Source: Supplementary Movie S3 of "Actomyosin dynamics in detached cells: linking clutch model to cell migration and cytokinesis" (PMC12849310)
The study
The authors film Dictyostelium discoideum cells that cannot adhere to the substratum, to examine the behaviour of the cell surface and of cortical actin and myosin II. Cells are detached by loss of talin A and B, by EDTA, or by a Lipidure-coated surface.

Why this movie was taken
It is part of the basic description of detached, polarized cells. It is a single bright-field panel with no fluorescent signal shown. The caption says only "detached cells"; the text cites it with a figure of a talin A/B null cell expressing GFP-myosin II, so that is the probable genotype. Cells were gently pressed under an agarose block to stop drifting; the authors say such analyses were made before cells began to migrate. They call the side with the pseudopod "anterior", but the frames carry no labels. There is no printed clock or scale bar; the frame interval of this movie is not stated (0.2–10 s across the study).

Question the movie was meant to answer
Does the shape of the cell surface change over time in a detached cell, and if so, where and how?

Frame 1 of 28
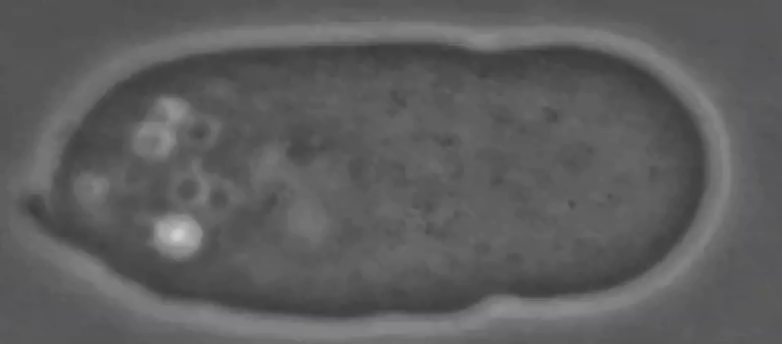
This Dictyostelium cell, probably a talin A/B null, has lost its grip on the substratum but is still polarized. Its shape depends on the actin-rich cortex under the membrane. In attached amoebae, actin polymerization pushes out a pseudopod at the front, myosin II filaments contract the cortex at the rear and sides, and talin helps couple the flowing actin to adhesions, turning that force into movement. Without this coupling, the cortex may still flow and contract while the cell goes nowhere; here the question is whether the surface changes shape as it does so.

The cell is elongated, with one broad, smoothly rounded end full of fine granular cytoplasm, and an opposite end that tapers to a small dark tip and holds a cluster of round vesicles or vacuoles, one strongly refractile. The blunt end is probably the anterior and the tapered one a uropod-like rear, though nothing labels them. A shallow notch indents each flank at nearly the same level, nearer the blunt end. The matched pair suggests a constriction encircling the cell, perhaps a contractile cortical band or the base of a recently extended pseudopod. A single frame cannot separate these, or show whether the notches move; actin and myosin II are not visible here.

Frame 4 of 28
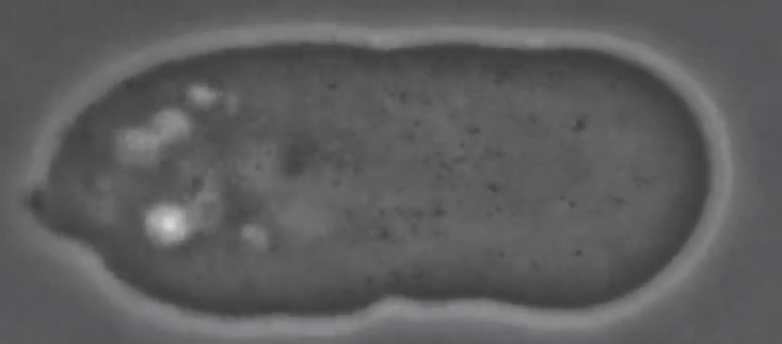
The cell carries its constriction backward along the body while the cell itself stays in place. The paired notches on the two flanks travel together at a steady pace, covering roughly 15% of the cell length toward the tapered end, while the blunt front and the tail tip hardly move. A second, much fainter dent is already following on each flank. The cell in front of the main notches lengthens as the part behind shortens. This weakens the idea of a fixed contractile band: a cleavage-type furrow would stay put and deepen, whereas this one moves and remains shallow.

The likely driver is rearward flow of the actin cortex, uncoupled from the substratum. A contraction wave passing through a stationary cortex would look the same in bright field. However, the paper's myosin II film matches this cell's outline frame for frame, and there individual cortical myosin filaments slide rearward at nearly the furrows' speed, so the notches are probably carried by moving cortex. The vesicles shuffle but stay in the rear, so the movement is mainly at the surface. Beside the tail, one flank has become concave, possibly an earlier furrow arriving there.

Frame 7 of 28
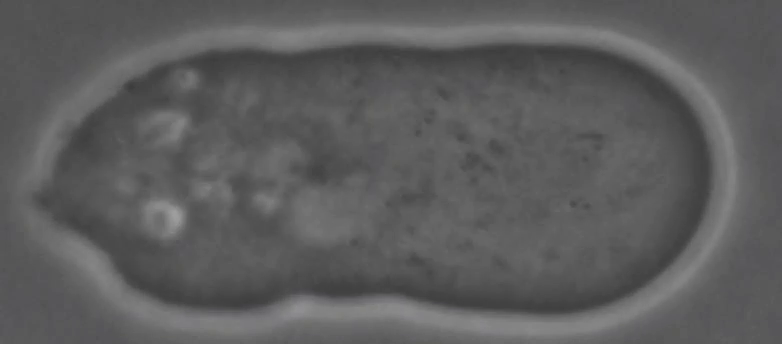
The cell keeps carrying its surface relief rearward without moving itself. The main furrow on both flanks travels another 14% or so of the cell length, at about the earlier pace, and stays shallow. The second, fainter dent on each flank follows, roughly holding its distance. These trailing dents lie at different levels on the two flanks, offset by about 7% of the cell length, so they are not a single ring. Dents keeping their spacing fit a cortex flowing as one sheet, as the sliding myosin filaments in the companion film of this cell indicate.

As the furrow nears the rear, the bulge behind it shortens and the concave flank beside the tail lengthens. The front barely advances, so new actin is probably assembled there and taken apart toward the rear, as in other crawling amoebae.

Inside, a pale rounded body (perhaps nucleus or contractile vacuole) and a nearby dark patch drift slightly forward, opposite to the surface. That hints at cytoplasmic return flow, though organelle transport could explain it. The brightest vesicle's change to a ring probably reflects focus.

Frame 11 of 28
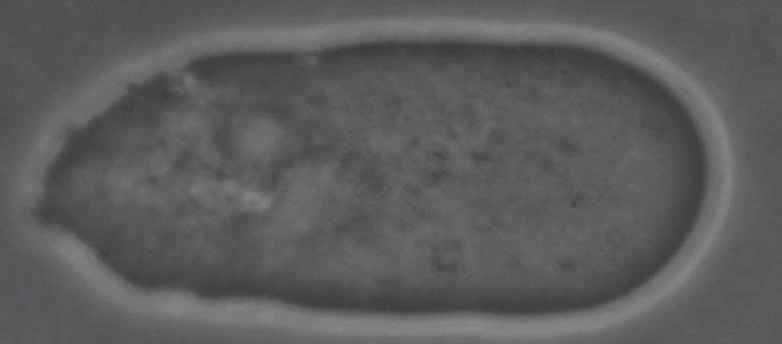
The cell delivers its surface relief into the tail, where the relief flattens and the surface wrinkles. The leading furrow moves another 18% or so of the cell length rearward, at essentially the same pace as before, and grows shallower. The second dent on each flank follows at a similar spacing, while neither the front nor the tail tip advances. Behind them the front half looks almost smooth, but from about frame 10 a barely visible new dent moves rearward along each flank. Furrow formation has therefore weakened rather than stopped.

Near the tail, one flank has become finely crinkled. Incoming cortex is probably being compressed there; in the companion myosin II film of this cell, filaments are densest in the rear and slide somewhat more slowly toward it, as expected if cortex crowds and contracts there.

Vesicles beneath that flank stay roughly in place as the relief moves past, supporting motion confined to the surface. The pale bodies' forward drift has not continued, weakening my earlier suggestion of cytoplasmic return flow.

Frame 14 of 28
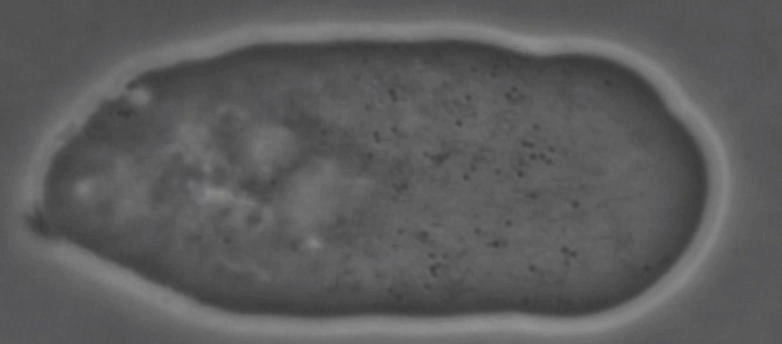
The cell starts a second, stronger round of surface relief just as the first is absorbed at the tail. A new furrow appears on one flank behind the front, deepens and shifts slightly rearward, with a much shallower dent opposite; a second indentation follows on the front shoulder. The front itself does not advance: the shoulder is drawn inward while the opposite front corner swells slightly, leaving a narrower cap. That argues against a new pseudopod pushing out. A lapse in cortex assembly at the shoulder, or a local contraction, could produce the dent. Myosin-driven contraction is not well supported, because the companion film of this cell shows almost no myosin II filaments in the basal cortex near the front, though it cannot see the shoulder itself above the base. The unequal flanks also argue against a uniform ring.

The older relief keeps its earlier pace on one flank; on the other it smooths out and the tail side becomes nearly straight. The tail therefore seems able to take up the incoming surface, probably by cortical disassembly.

One vesicle beneath the tail flank now slides rearward, more slowly than the relief, perhaps dragged by the cortex. The sharper granules probably reflect focus.

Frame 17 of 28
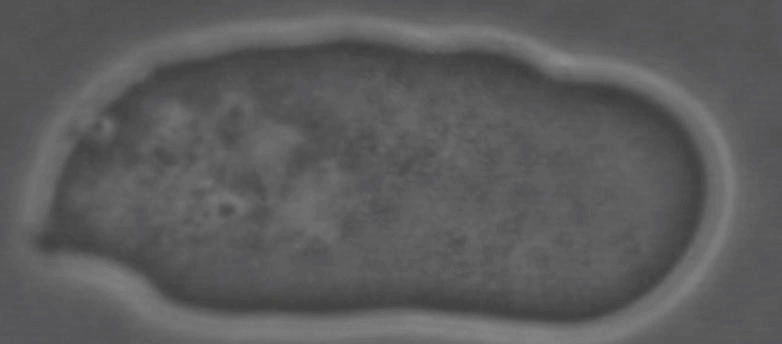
The cell now carries its second round of relief rearward as it did the first. On the flank with the deeper furrows, the shoulder dent grows into a distinct furrow and moves about 16% of the cell length, as does the furrow ahead of it, so their spacing holds; the shallow dent opposite keeps pace. Dents arising at different times near the front share one speed, as expected if a continuously flowing cortex carries them.

The front gains no length. Its furrowed shoulder is drawn in while the opposite corner fills out, so cytoplasm is probably displaced toward the less constrained side.

My last note judged the tail's uptake too early: its nearly straight flank is now deeply concave, with a bulge close to the tip. The tail tip itself swings sideways toward this flank, by about 2-3% of the cell length, which would deepen the hollow without any change in surface supply. Cortex arriving faster than it is dismantled may add to it, but the swing makes that less certain. On the other tail flank, the peripheral vesicle slides further rearward, supporting drag by the cortex. The granules' disappearance coincides with a focus shift.

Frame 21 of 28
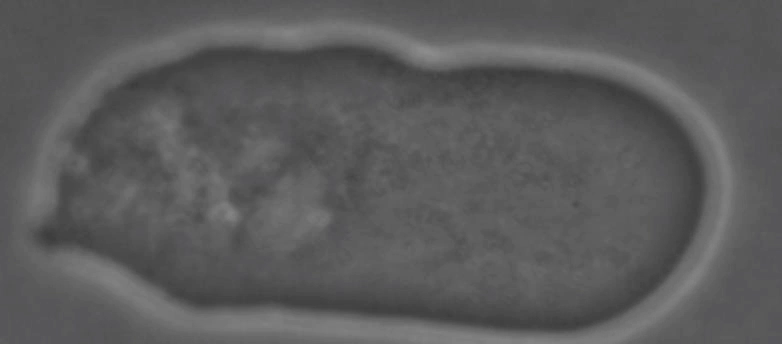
The cell keeps sending its furrows backward along a body that goes nowhere. The deeper furrow on the more strongly furrowed flank travels about 20% of the cell length, close to its earlier pace per frame. The furrow ahead of it keeps its spacing, and the shallow dent opposite moves nearly as far. Depth hardly changes, so the deeper furrow is not developing into a cleavage furrow.

The surface in front of that furrow roughly doubles in length yet stays smooth, with neither a new dent nor an advancing front. If the cortex is flowing, fresh actin cortex must be filling this stretch. Membrane need not follow: in swimming and crawling amoebae a labelled surface receptor was not swept back with surface projections [PMC3770602], whereas in migrating cells a bleached lipid label did move rearward relative to the cell [PMC5636814]. Furrows would then mark occasional disturbances in a cortex that flows without them.

The bulge near the tail tip eases into a more oblique slope, but the hollow beside it loses only about a quarter of its depth, and the tip keeps its new position. Any pile-up there has been only partly relieved. The peripheral vesicle also slips rearward, about one-third as far as the furrows, consistent with loose coupling to moving cortex.

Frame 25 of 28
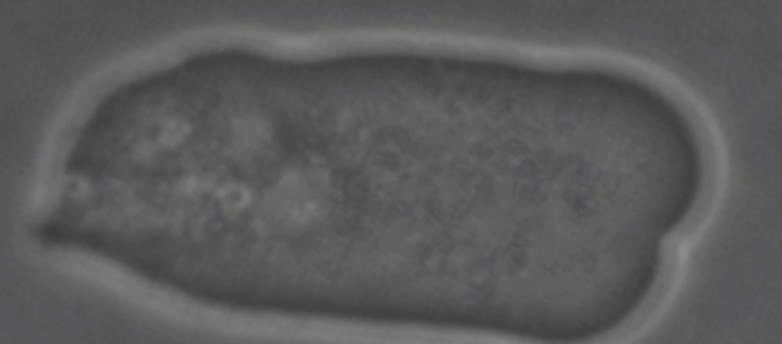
The cell begins a third round of surface relief, this time most strongly on the other side. While the earlier furrow makes its steady rearward trip, another 19% or so of the cell length, the front first dents shallowly on the previously furrowed side in frame 22, and that dent is gone a frame later. The front margin on the other side then flattens and abruptly folds into a sharp notch, about 4% of the cell length deep, beside the previously smoother flank. A shallow dent follows on the opposite shoulder. The front tip does not advance, but the opposite shoulder swells slightly as the notch deepens. A local lapse in actin assembly between two bulging areas would leave such a notch; a local contraction is also possible, although the companion film of this cell shows hardly any myosin II filaments in the basal cortex near the front. The brief dent and the change of dominant side suggest that furrow initiation is local and irregular, and that not every dent is taken up by the flow.

The older furrow becomes shallower toward the rear, and the shoulder beside the tail smooths out, consistent with the tail absorbing incoming surface. The peripheral vesicle creeps closer to the tail tip, much more slowly than the furrow, supporting only loose coupling to the cortex.

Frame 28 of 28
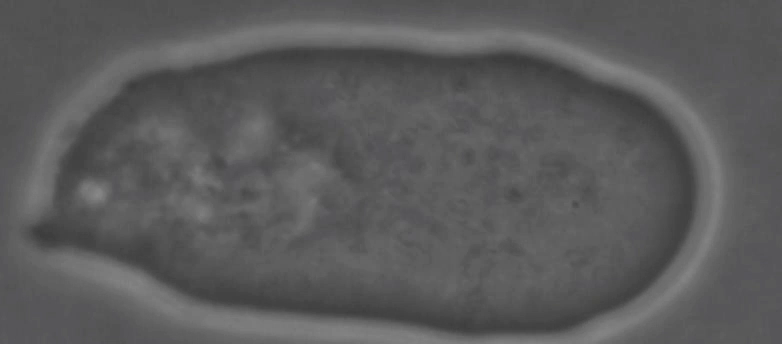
The cell carries its deep front notch backward while the notch opens out. It slides around the front corner onto the flank, about 14% of the cell length in three frames, close to the usual furrow pace. It loses about half its depth in the first frame and ends as a faint dent. The flow therefore seems to transport it, as it did earlier furrows, while cytoplasmic pressure or renewed actin assembly probably pushes it out. The front cap becomes round but gains no length.

The opposite flank moves its shallow dent about 15% of the cell length rearward, at the usual pace, and a fresh, deeper dent forms in front of it. The switch of dominant side was therefore brief, and irregular, local initiation still fits.

The older furrow fades into the tail shoulder, consistent with cortex being dismantled there. The peripheral vesicle stops creeping rearward and shifts slightly inward, as if released from cortical drag.

Overall, the surface does change shape: dents arise near the front, and most travel back at nearly constant speed and vanish toward the tail. Bright field alone cannot tell cortical flow from contraction waves, but myosin filaments moving at nearly the same speed in the companion film of this cell make flow much the better explanation.

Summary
This detached Dictyostelium cell, probably a talin A/B null, keeps its surface moving while its body stays in place. Actin assembly near the front and myosin II contraction toward the rear probably drive the cortex backward; without adhesion, that flow gives no visible travel. Neither protein is visible here, but the paper's myosin II film matches this cell's outline frame for frame. In it, filaments slide rearward and crowd into the tapered end. Only frame numbers can be given, since the interval is unknown.

At frame 1 a shallow furrow notches both flanks. It travels rearward at roughly 4.5–5% of cell length per frame, followed by fainter dents from about frame 4, and flattens near the tail around frames 11–14. Very faint dents follow from about frame 10. By frame 14 a second, stronger round has formed behind the front, mainly on one flank. These dents reach mid-body by frame 21 and fade near the tail by frame 28. A third round begins by frame 25; its deepest notch slides around the front corner while opening out, and a shallow dent moves back opposite. Cell length changes by only about 3%, so cortex arriving at the tail is probably dismantled there and replaced toward the front.

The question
Yes, the surface changes shape continually. Dents usually arise at the front or its shoulders, move rearward along the flanks at nearly constant speed and disappear beside the tail, while the front stays almost still and the tail tip only swings slightly sideways. Frames 1–11 show the first round travelling, frames 14–28 the second, and frames 25–28 a notch that is carried back but largely flattens on the way.

The movie answers whether and where clearly. It answers how only partly: absolute speed needs the frame interval and scale, and bright field cannot tell flowing cortex from waves in a stationary one. The companion film helps: mid-body myosin filaments move about 4.5% of cell length per frame, close to the furrows' 4.8%, so furrows are probably carried by the cortex. Earlier work on non-adherent cells saw similar front-to-back curvature waves, absent without myosin II, but could not separate waves from transport [PMC3305346]. The myosin-rich tapered end supports calling the blunt end anterior.

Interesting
First, furrows start irregularly: nearly symmetrical at frame 1, mostly one-sided at frame 14, a front dent lasting one frame at frame 22, and briefly stronger on the other side at frame 25. Initiation seems separate from the transport that follows. A gap in actin assembly is a plausible cause, since the companion film shows few myosin filaments near the front, but it images only the basal cortex. I am moderately confident of the pattern and unsure of the cause. Imaging actin and myosin II together in three dimensions would show which changes first, and whether furrows encircle the cell.

Second, a vesicle beneath the tail flank creeps rearward about one-third as far as the furrows (frames 17–21), then stops. Loose drag by the cortex is possible, but one vesicle and shifting focus make this tentative. Tracking labelled vesicles alongside photobleached cortical marks would test it.

Third, a hollow and bulge appear beside the tail around frames 15–17 and ease only slowly through frame 25. Surface may sometimes arrive faster than it is removed, but the tail tip also swings toward that flank, which could make the hollow by itself. Confidence is low. Whether membrane travels with the cortex is also open: reports of surface flow in this amoeba disagree [PMC3770602, PMC5636814]. Membrane and cortex markers together, with acute inhibition of endocytosis or actin turnover, would test both points.

